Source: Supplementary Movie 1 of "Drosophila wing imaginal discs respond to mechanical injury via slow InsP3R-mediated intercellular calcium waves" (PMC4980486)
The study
The authors use live imaging and genetics to ask what calcium signalling does in the wing imaginal disc of Drosophila larvae, both in discs dissected and cultured (ex vivo) and in discs inside the larva.

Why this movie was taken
It is the basic ex vivo recording of a control disc, with no gene knocked down (nub>GCaMP6s crossed to yw). The disc was dissected, placed apical side down in culture medium (Schneider's medium with insulin and fly extract) and held under the membrane of a culture insert at 21 °C. The calcium sensor GCaMP6s is driven by nubbin-Gal4, a wing pouch driver; it is shown in grey and is brighter when intracellular calcium is higher. Single panel, spinning-disc confocal, 25x water objective; each frame is a maximum intensity projection of a z-stack. One stack every 10 s, 360 frames; the printed clock runs from 0 to 3590 sec (about 1 h). Scale bar 100 µm.

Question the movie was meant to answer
Does calcium in the cells of a cultured wing disc change over time, and if so where, when and in what pattern?

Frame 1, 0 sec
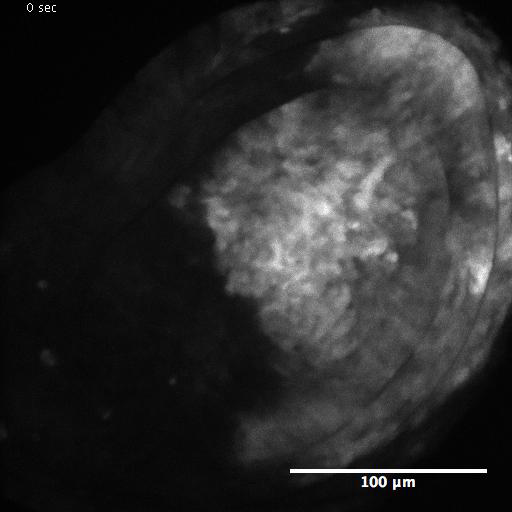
The wing imaginal disc is a larval epithelial sac: a tall, tightly packed columnar layer, the disc proper, faces a thin peripodial layer across a narrow lumen. Its oval pouch will become the wing blade, and the folds around it will form the hinge. Nubbin-Gal4 restricts GCaMP6s largely to the pouch and nearby hinge.

In epithelia like this one, cells keep cytosolic calcium low by pumping it into the ER and out of the cell. IP3 receptors can release the ER store in seconds, and gap junctions can pass the signal to neighbours. This recording asks whether unperturbed cells in culture do this, alone or together.

At this moment a large part of the pouch, together with stretches of the folds, gives high GCaMP6s signal and ends at a sharp, ragged border that cuts across the tissue instead of following a fold. The darker tissue beyond it still glows faintly above the empty background, so it probably expresses the sensor and holds low calcium; the border would then be the edge of a calcium signal. Uneven expression could also contribute, as could overlapping, folded layers in the projection, especially to the brighter clusters in the central pouch. Only change over time will separate active signalling from a fixed pattern.

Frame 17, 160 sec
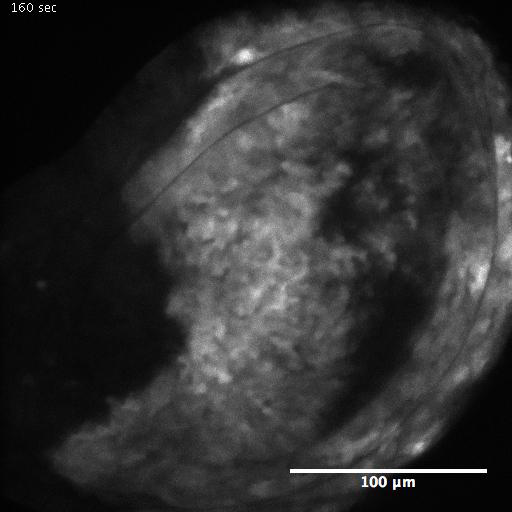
Pouch cells are passing a calcium rise from neighbour to neighbour as an intercellular wave. Cells that were dark at 0 sec have switched to high GCaMP6s signal in sequence, so the front advanced about 30-40 µm through the central pouch (roughly 0.2 µm/s) and farther, around 100 µm, along the flanking folds. Landmark cells stayed in place, so the signal moved, not the tissue. The dark area beyond the front is therefore largely sensor-expressing tissue at low calcium.

Behind the front, cells are recovering. Darkening began along the pouch edge farthest behind the front by about 80 sec, then spread into the pouch and took in the bright elongated cluster by 160 sec. Cells near the original front are still bright, so elevation lasts over two minutes there.

The ragged, cell-by-cell front fits IP3-driven ER release relayed through gap junctions, with pumps restoring low calcium, but this recording does not test that mechanism.

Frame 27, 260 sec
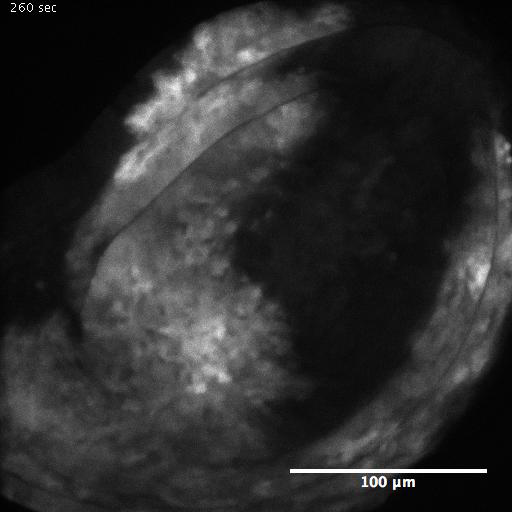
The wave has crossed the rest of the pouch. The calcium rise has travelled another 40 µm or so to the pouch margin, at roughly 0.4 µm/s, and the folds beyond are now active too. In one outer fold the newly recruited cells are the brightest in the tissue. Cells at the pouch margin flared around 210 sec and then settled to a lower level by 230 sec, as expected if fast store release outruns clearance at first.

Recovery follows in the same direction at a similar pace, leaving a travelling band of high calcium about 70-100 µm wide. That implies each central cell stays elevated for around three to four minutes. A few clusters lagged behind the recovery edge until about 190 sec, then dimmed.

Recovered cells have not fired again despite active neighbours, so they are probably refractory, perhaps through inhibited IP3 receptors or depleted stores. The fold along the trailing side stays bright, reflecting either prolonged elevation or stronger sensor expression.

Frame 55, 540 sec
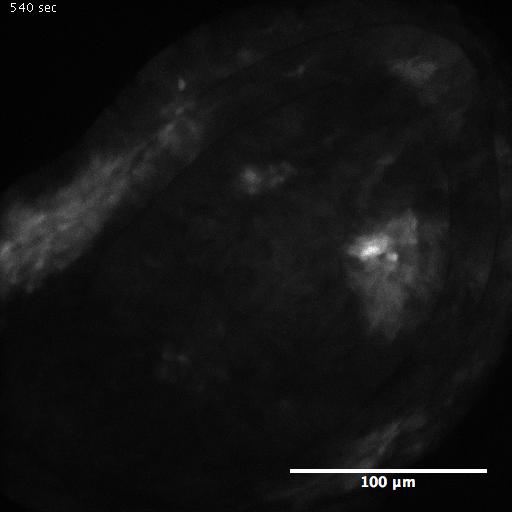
The first wave is ending and the pouch has begun to signal again, now locally. In the pouch, recovery closed in from several sides: the active area shrank to an island in the half farthest from where recovery began, and this had almost gone dark by 540 sec. Those cells stayed elevated for about five minutes, longer than the marginal cells recruited after them (a little over three), so the duration of elevation varies between cells. In the hinge, the wave swept on along the outer fold and is fading there last. The trailing fold has dimmed too, so its brightness was mainly prolonged calcium elevation.

A cluster about 15 µm across fired alone at 350 sec in recovered pouch and was dark by 400 sec, so recovered cells are not uniformly refractory, as I had suggested. At the upper end of the trailing fold, hinge cells also flashed repeatedly, near 370, 420 and 480 sec, each time for about a minute or less and without launching a wave. In the pouch patch that first darkened, cells flickered from 420-430 sec and reactivated steadily from about 490 sec, and the active patch has since grown to roughly 40 by 60 µm. Probably their stores and IP3 receptors have recovered enough to relay a new signal; its trigger is unknown.

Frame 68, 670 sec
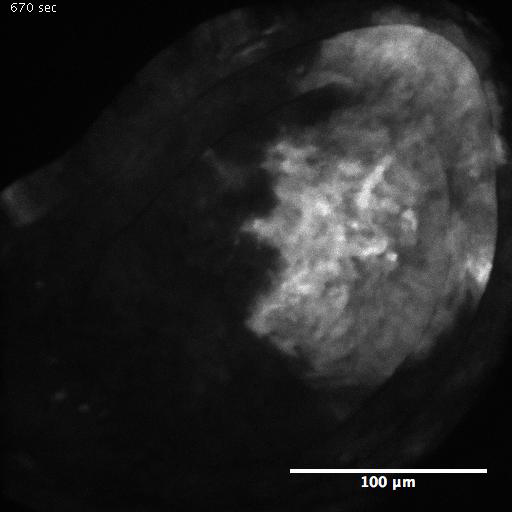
The local reactivation has become a second intercellular wave, so the tissue can relay calcium repeatedly. From the same side of the pouch that recovered first, the front advanced 40-50 µm inward by 670 sec, at 0.3-0.4 µm/s, close to the first wave. Cells in the first patch are still elevated, so the active area is expanding without yet forming a trailing edge.

The hinge site that had been flashing on its own fired again at 550 sec. This time it spread along the fold, and joined the pouch activity by about 650 sec. The two sites could be independent initiations, or linked by cells hidden in the fold.

Newly recruited cells often peak at the front, and the brightest cluster at 540 sec dropped to a plateau by 560 sec, consistent with rapid ER release followed by partial clearance. In the upper pouch, separate clusters 10-20 µm across flickered from 530 sec to beyond 620 sec without recruiting the cells around them. The front is indented nearby, perhaps because those cells are still partly refractory.

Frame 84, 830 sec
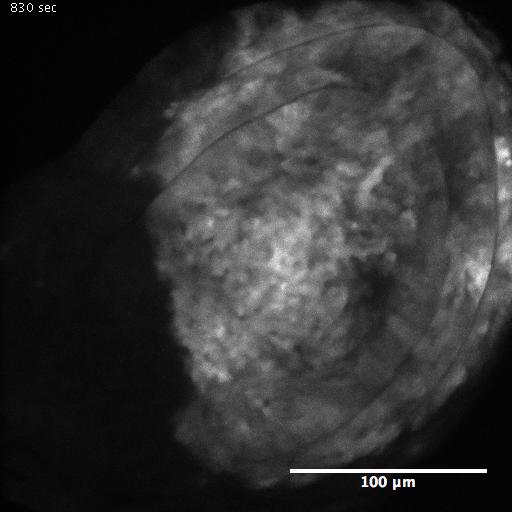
The second wave has recruited most of the visible pouch and is spreading through the hinge folds. Its front moved about 60 µm in 160 s, averaging close to 0.4 µm/s, but unevenly: the fastest advance came before about 720 s, followed by a slowdown in the central pouch. One patch fired ahead of the front by 700 s and was absorbed within 20 s, so spread is not strictly cell by cell; hidden connections or a diffusing signal could explain it. The indentation also filled by then, so any refractoriness there was brief.

At 720-750 s, pouch cells were active right up to a crease while cells just across it stayed dark; these were then recruited along the fold at about 0.5 µm/s. Probably the crease separates cells that are distant along the folded sheet.

A cluster in the outer hinge flared near 780 s, then dimmed. Recovery has begun as a small dark patch in the early-activated side of the pouch, while most recruited cells remain elevated.

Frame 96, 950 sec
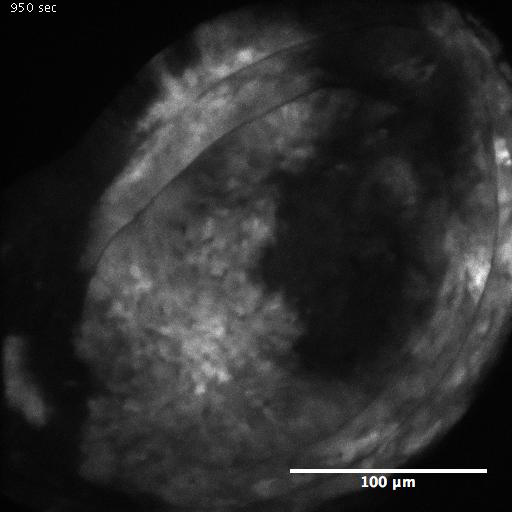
The second wave has swept the rest of the pouch while recovery opens behind it. The front covered about 40 µm by 890-910 s, at 0.5-0.6 µm/s, then halted along a smooth curved edge, probably the pouch margin. In the adjoining hinge fold, cells are still being recruited. Beyond the margin, a small cluster flared at 850-870 s and was no longer distinct by 890 s; two new foci fired by 930 s and joined into a strip about 50 µm long. They could be separate initiations or signals arriving through hidden tissue.

Recovery lagged, then accelerated: after 870 s a second dark patch opened and merged with the first, clearing roughly 90 by 100 µm by 950 s. Central cells stayed elevated about four minutes, but the first-reactivated cells for five to six. Elevation is therefore not a fixed timer; probably coupled neighbours or continued IP3 supply influence when it ends. The trailing fold remains elevated, as in the first wave.

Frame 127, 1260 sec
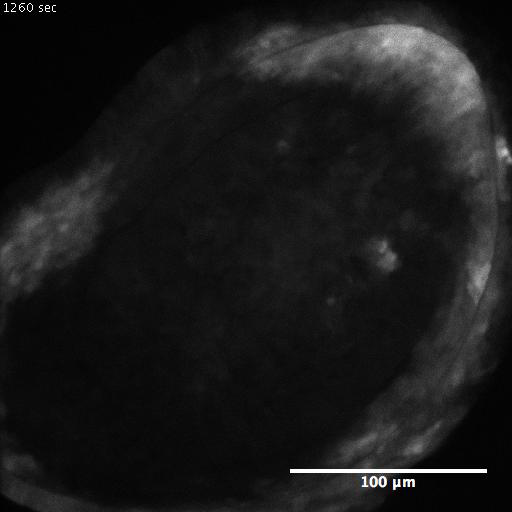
The second wave has left the pouch, and the hinge is signalling again. The halt I described at the pouch margin was only a pause: by 1000 sec the isolated strip beyond it had merged with active pouch and hinge cells. Recovery then closed in from several sides, as in the first wave. An island about 90 µm long at 1100 sec, in the half of the pouch farthest from the start, went dark between 1160 and 1210 sec. Its cells had been elevated for nearly five minutes, against about four in the central pouch, so slow calcium clearance is probably a recurring property of this region. In the hinge fold, recovery ran along the cells at about 0.5 µm/s.

A new focus about 45 µm wide lit up in the recovered hinge between 1050 and 1100 sec, then spread around the fold at roughly 0.3-0.4 µm/s to meet the still-elevated trailing fold. In the early-recovered pouch, small groups of cells have flickered in turn since about 1180 sec, at slightly different positions; the one active now is about 15 µm across. Such flickering may precede another wave or simply fade, as the 350 sec cluster did.

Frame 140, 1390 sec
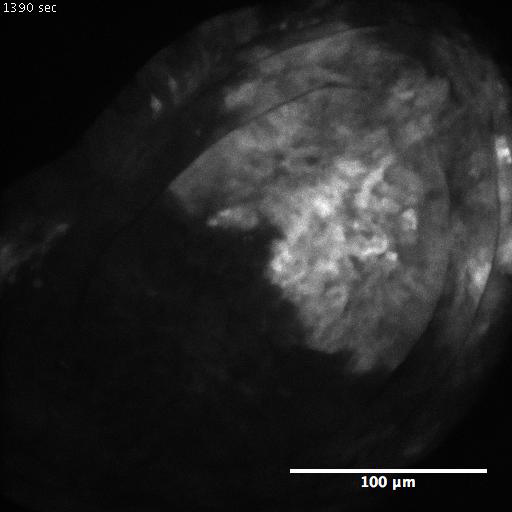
The local cluster seeded a third intercellular wave rather than fading. From about 15 µm at 1260 sec it recruited neighbours to span roughly 40-45 µm by 1300 sec. It started on the side of the pouch where the second wave began, about 12-13 minutes after that onset, so cells there probably recover excitability first or receive more of the trigger.

The wave has several sources. By 1300 sec a second patch fired at the pouch margin, just across a crease from active hinge cells, while hinge activity also extended into the pouch. These merged with the central patch by 1370 sec. The marginal patch may have been relayed from the hinge or begun independently.

The central front averaged about 0.4 µm/s inward, as before, but slowed after 1350 sec while spread toward the lateral pouch continued faster. Meanwhile much of the hinge, including most of the trailing fold, is recovering, and its activity has passed largely to the pouch, where no recovery edge has opened.

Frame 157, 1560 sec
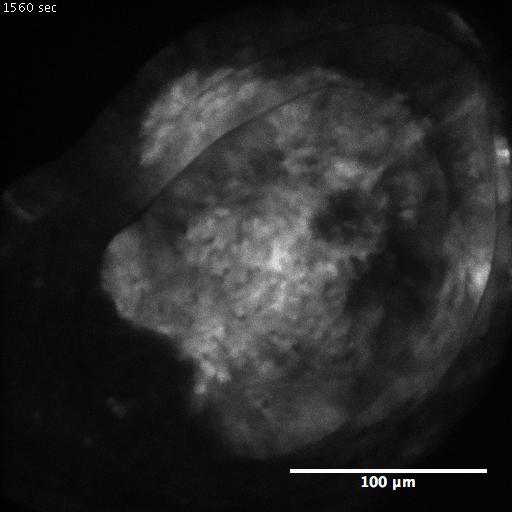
The third wave is recruiting the far side of the pouch while recovery opens behind it. Its central front advanced about 60 µm, still near 0.35-0.4 µm/s. It again did not spread purely from cell to cell: near the pouch margin, a faint cluster at 1420 sec gave way by 1480 sec to an active patch about 30 µm wide, which merged with the front by 1530 sec. A lateral lobe joined by 1560 sec.

Hinge cells across the crease followed: an outer cluster flared at 1420 sec and dimmed, then the fold was recruited, mostly between 1450 and 1500 sec. The trailing fold has partly brightened again, so its recovery was brief or incomplete.

Clearance began around 1530 sec on the side where this wave started, roughly 4.5 minutes after its seed appeared. By 1560 sec two dark patches had opened there, one nearly encircled by active cells. Active neighbours therefore do not prevent recovery, perhaps because IP3 receptors inactivate or stores run down locally.

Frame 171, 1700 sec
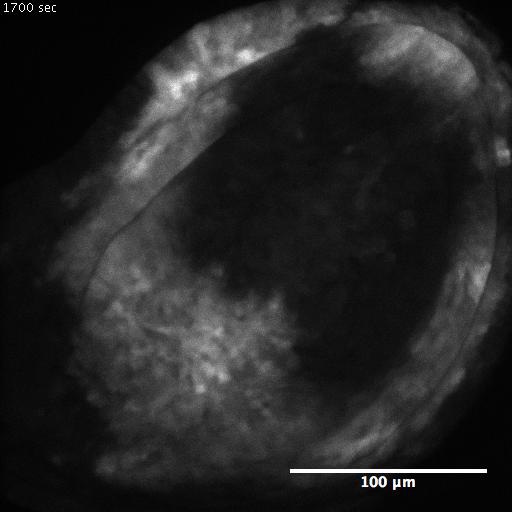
The third wave is leaving the pouch as a directed band. Recovery took the upper pouch first, mostly between 1580 and 1630 sec and too broadly for a narrow edge, then moved inward at roughly 0.4 µm/s. The brightest central cells of 1560 sec briefly lingered as islands and were dark by 1680 sec. Ahead of them, low-calcium cells were recruited over about 50 µm at a similar pace, so the active region has so far shifted toward the far half of the pouch.

The hinge is now the more active tissue. Along the fold beside the pouch, the front ran at about 0.5 µm/s with clearance behind it, and by 1580-1610 sec an outer fold had ignited and became the brightest tissue. A separate signal flared at the end of the trailing fold around 1580 sec, spread around the hinge, then stalled from about 1630 sec beside cells that had been active shortly before. That suggests local refractoriness, although fold geometry could also stop it. The recovered pouch, though bordered by active hinge, has not reignited.

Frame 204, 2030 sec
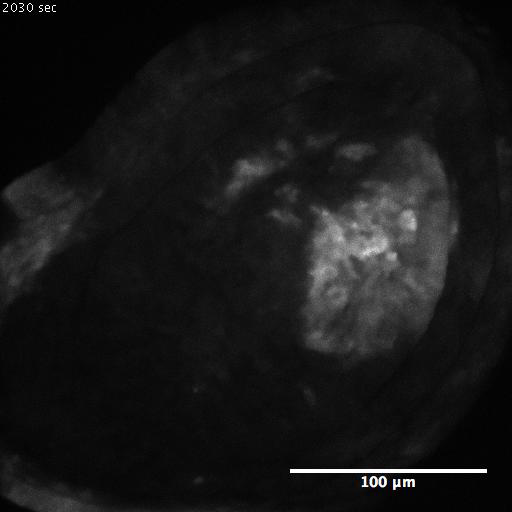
The pouch has cleared its third wave and begun a fourth. On the far side of the pouch, recovery closed around the last active cells, leaving a shrinking island by 1810 sec, as in the first two waves; only a few still signalled at 1860 sec. The hinge stayed active almost all around the pouch until then, then largely recovered, leaving mainly outer folds elevated.

The new wave ignited between 1860 and 1920 sec, apparently on the side that seeded the previous two, about 11 minutes after the third. A dark band separates it from active hinge, so a local trigger is likely, though hidden cells could have relayed it. It now spans about 75 by 110 µm. Its inward front is slow, near 0.2 µm/s, perhaps because these cells are less excitable.

Nearby in the upper pouch, a pair of foci seen at 1810 sec was gone by 1860 sec, and other clusters have since flared patchily, suggesting signals too weak to recruit all their neighbours.

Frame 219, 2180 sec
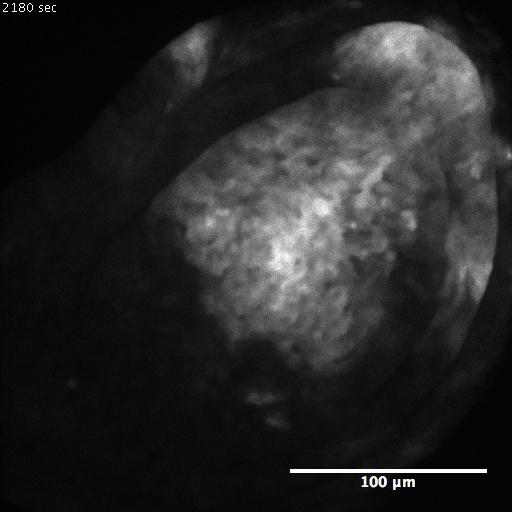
The fourth wave has recruited the upper and central pouch and entered the hinge, while recovery opens behind it. The patchy upper clusters did not stay too weak to spread, as I suggested at 2030 sec: they joined the main area by 2060 sec. Activity then ran along the upper pouch at 0.6-0.7 µm/s, while the original inward front nearly stalled. The low-calcium notch between them filled in about 30 s after 2100 sec, perhaps because cells there received signal from two sides. The front has since made little headway, although two small clusters have flared ahead of it.

From about 2100 sec, nearby hinge folds were recruited over roughly 50 µm in 30 s, too fast for one front at earlier speeds, so the signal probably entered at several points. Another outer-fold focus flared at 2180 sec as older hinge activity cleared.

Recovery began around 2130-2160 sec on the initiating side, again four to five minutes after onset.

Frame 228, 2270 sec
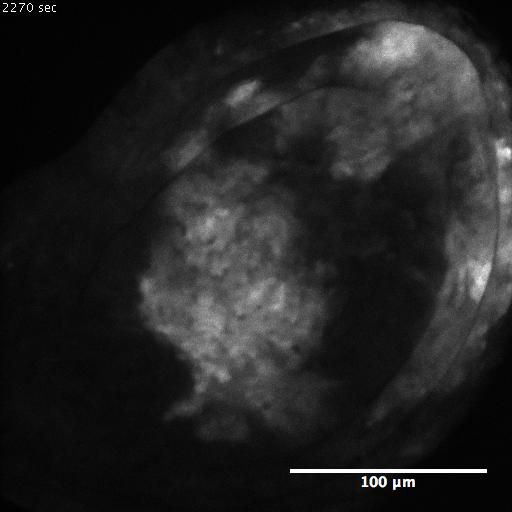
The fourth wave is moving again, with recovery close behind it. The stall at 2180 sec was temporary: small clusters ahead of the front enlarged and had merged with it by about 2210 sec. The elevated area then extended about 45 µm on that side, near 0.5 µm/s, and about 30 µm laterally, so islands that fire early probably help carry the wave across cells that relay poorly.

Recovery swept the initiating side at roughly 0.5 µm/s, and from about 2240 sec a second cleared region opened along the upper margin. The two joined by 2270 sec, separating the main pouch band from the cells still elevated beside the hinge. Central cells cleared with the passing edge after about three minutes, against nearly four in the second and third waves, so elevation in the same cells is getting shorter.

In the hinge, the trailing fold recruited another 55 µm or so, near 0.6 µm/s. The 2180 sec outer focus was gone by 2200 sec, whereas the fold across the upper crease lit in separate, shifting patches, perhaps because relay there is weak or partly hidden.

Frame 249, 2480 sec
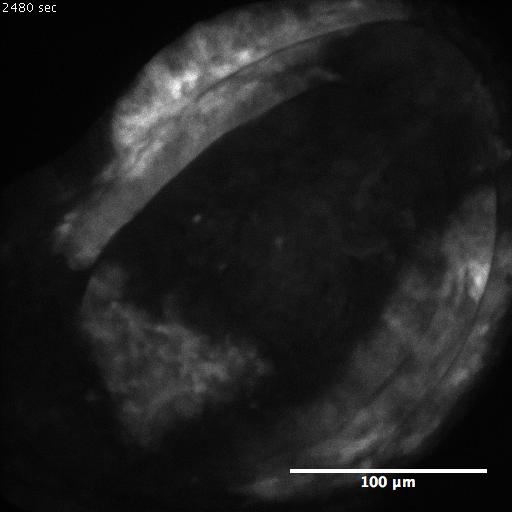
The fourth wave is finishing on the far side of the pouch, while a possible fifth enters from the hinge. The front reached a smooth outer boundary by about 2300-2340 sec and stopped there, probably at the pouch margin. Recovery then followed at roughly 0.3 µm/s and closed in from below too, leaving an island some 90 µm across.

From about 2380-2410 sec, pouch cells beside the trailing fold lit up again and the signal moved 25-30 µm inward. This is the side where earlier waves began, but only eight to nine minutes after the fourth. Because the active area is continuous with hinge that stayed elevated, relay from the hinge is more likely than a separate local trigger, although hidden cells prevent certainty.

The patches across the upper crease joined by 2300 sec, so relay there was not persistently weak. Activity then ran along that fold, and the outer fold ignited after 2340 sec to become the brightest tissue. Beside it, a strip of upper-margin pouch that had just cleared lit again from about 2310 to 2420 sec but recruited nothing deeper. Hinge activity therefore probably crosses the crease yet need not start a pouch wave, perhaps because cells farther in are still refractory. The upper hinge that fired earlier had largely cleared by 2410 sec.

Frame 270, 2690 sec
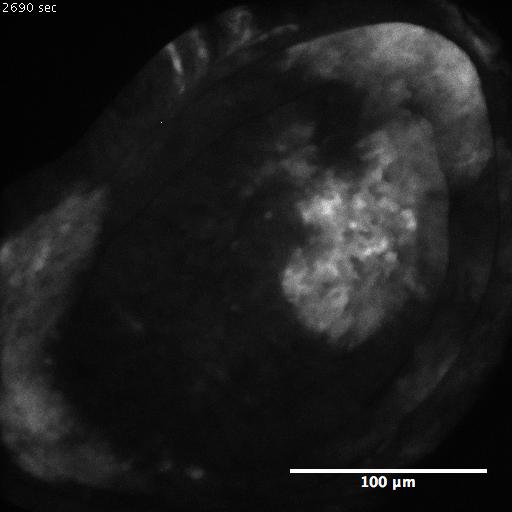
The possible fifth wave is real: pouch cells are now propagating it inward after much of its hinge source has recovered. Two clusters fired ahead of the active area by 2550 sec and merged with it by 2580 sec. The front then advanced about 35-40 µm by 2690 sec, near 0.3 µm/s, with several of the brightest cells at its edge. The trailing fold meanwhile cleared, so the pouch probably sustains the wave by its own release and relay.

On the far side, the fourth-wave island had gone dark by 2550 sec. An adjacent patch, about 20 by 35 µm, was active at 2660 sec but absent at 2620 and 2690 sec. Its cells could release calcium but not spread it, perhaps because recently active neighbours remained refractory.

Hinge activity ran down the fold and around the lower pouch, clearing behind it. Along the upper hinge, faint patches at 2620 sec grew into a roughly 100 µm stretch by 2690 sec, faster than earlier fronts, suggesting several entry points.

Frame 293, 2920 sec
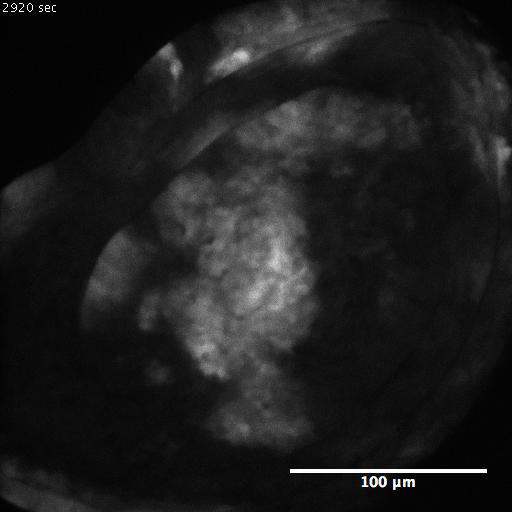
The fifth wave has become a broad pouch-wide event and is now splitting as recovery overtakes it. By 2730 sec the dark notch between the main area and the faint upper clusters had filled, and the upper pouch was then recruited at about 0.5 µm/s. The central front crossed 60-70 µm in total, averaging 0.3 µm/s.

Cells ahead of the front again helped carry the signal: a pair of clusters at 2730 sec was absorbed by 2770 sec, and a faint spot at 2840 sec preceded the lobe now in the lower pouch. At the far margin, an isolated patch seen by 2880 sec is now about 50 µm long. Adjacent hinge had already cleared, so simple relay across the crease is unlikely.

Recovery took the strip beside the trailing fold by about 2710 sec, some five minutes after it lit, but cells just inside it had been elevated for only about three minutes, roughly half as long as in the second wave. It swept inward quickly between 2840 and 2880 sec, then slowed beside the brightest central cells, leaving upper-margin cells nearly cut off. The upper hinge cleared as activity moved into the outer folds.

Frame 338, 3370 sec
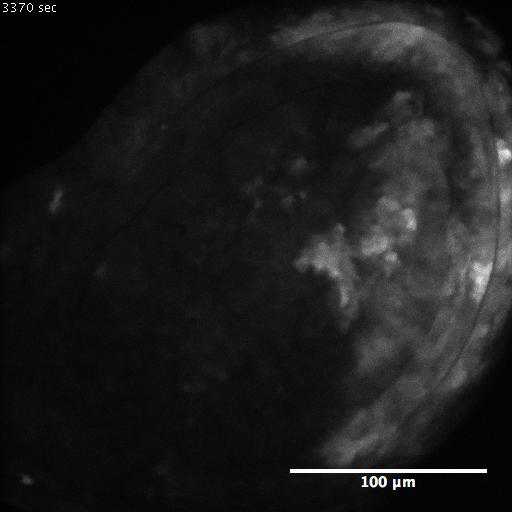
The fifth wave has finished in the pouch and a sixth has begun, after a false start. The lobes and isolated far-margin patch of 2920 sec had merged by 3000 sec, while upper-margin cells went dark. Recovery then closed toward the far side. From about 3070-3100 sec activity crossed the lower pouch margin into the hinge beyond it and moved outward at about 0.3 µm/s. The pouch itself was dark there by 3200 sec, and the hinge remnant had almost gone by 3300 sec. One bright cluster in the far half stayed elevated through 3170 sec.

A trailing-fold patch flashed between 3030 and 3080 sec. At 3100 sec a pouch patch lit 20-30 µm inside the crease, reached it by 3120 sec and ran along it, but these cells were dark again by 3170 sec. The fold opposite stayed active from about 3220 sec, and the same pouch cells rose again at 3260 sec, now for good, about 14 minutes after the fifth wave began there. The lasting wave was therefore probably relayed from the hinge, whereas the source of the failed one is unclear. A cluster ahead of the front has since become a patch about 30 by 50 µm, taking the front some 25-30 µm inward.

Small upper-pouch clusters keep firing and fading without spreading, perhaps because neighbours remain partly refractory. The upper hinge has largely cleared, shifting its activity toward the trailing fold.

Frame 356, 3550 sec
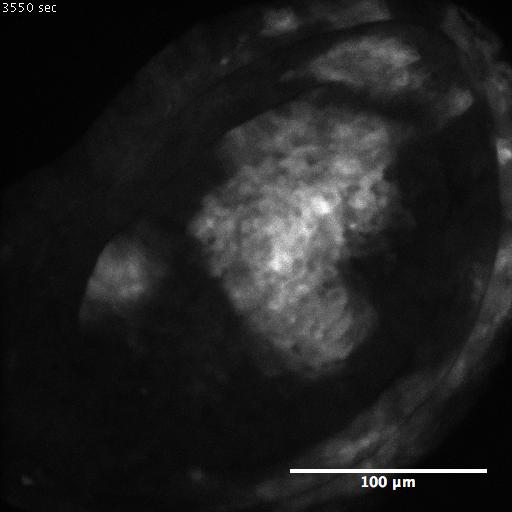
The sixth wave has recruited the central and upper pouch, while cells along its hinge-facing entry side recover. The upper-pouch clusters I said were failing to spread did go on to spread: by 3430-3460 sec they had grown into patches, and by 3490 sec they had joined the main area. The inward front barely moved until about 3430 sec, then covered some 35-40 µm between 3460 and 3520 sec (about 0.6 µm/s) as it absorbed small clusters ahead of it. Cells firing early again seem to carry the wave across its slow zone.

At the far margin, a small focus at 3490 sec grew to a patch nearly 50 µm long by 3530-3540 sec, cut off from the main wave by low-calcium cells, and it is already shrinking. The fifth wave did something similar, so this region repeatedly fires ahead of the front.

Recovery began near the hinge around 3430 sec, only about three minutes after lasting activity started there, and has cut a notch into the pouch. The upper hinge had cleared by about 3460 sec, yet a patch there some 55 µm long ignited after 3520 sec, beside newly active pouch cells. Relay outward across the crease is likely, and any refractoriness there was short.

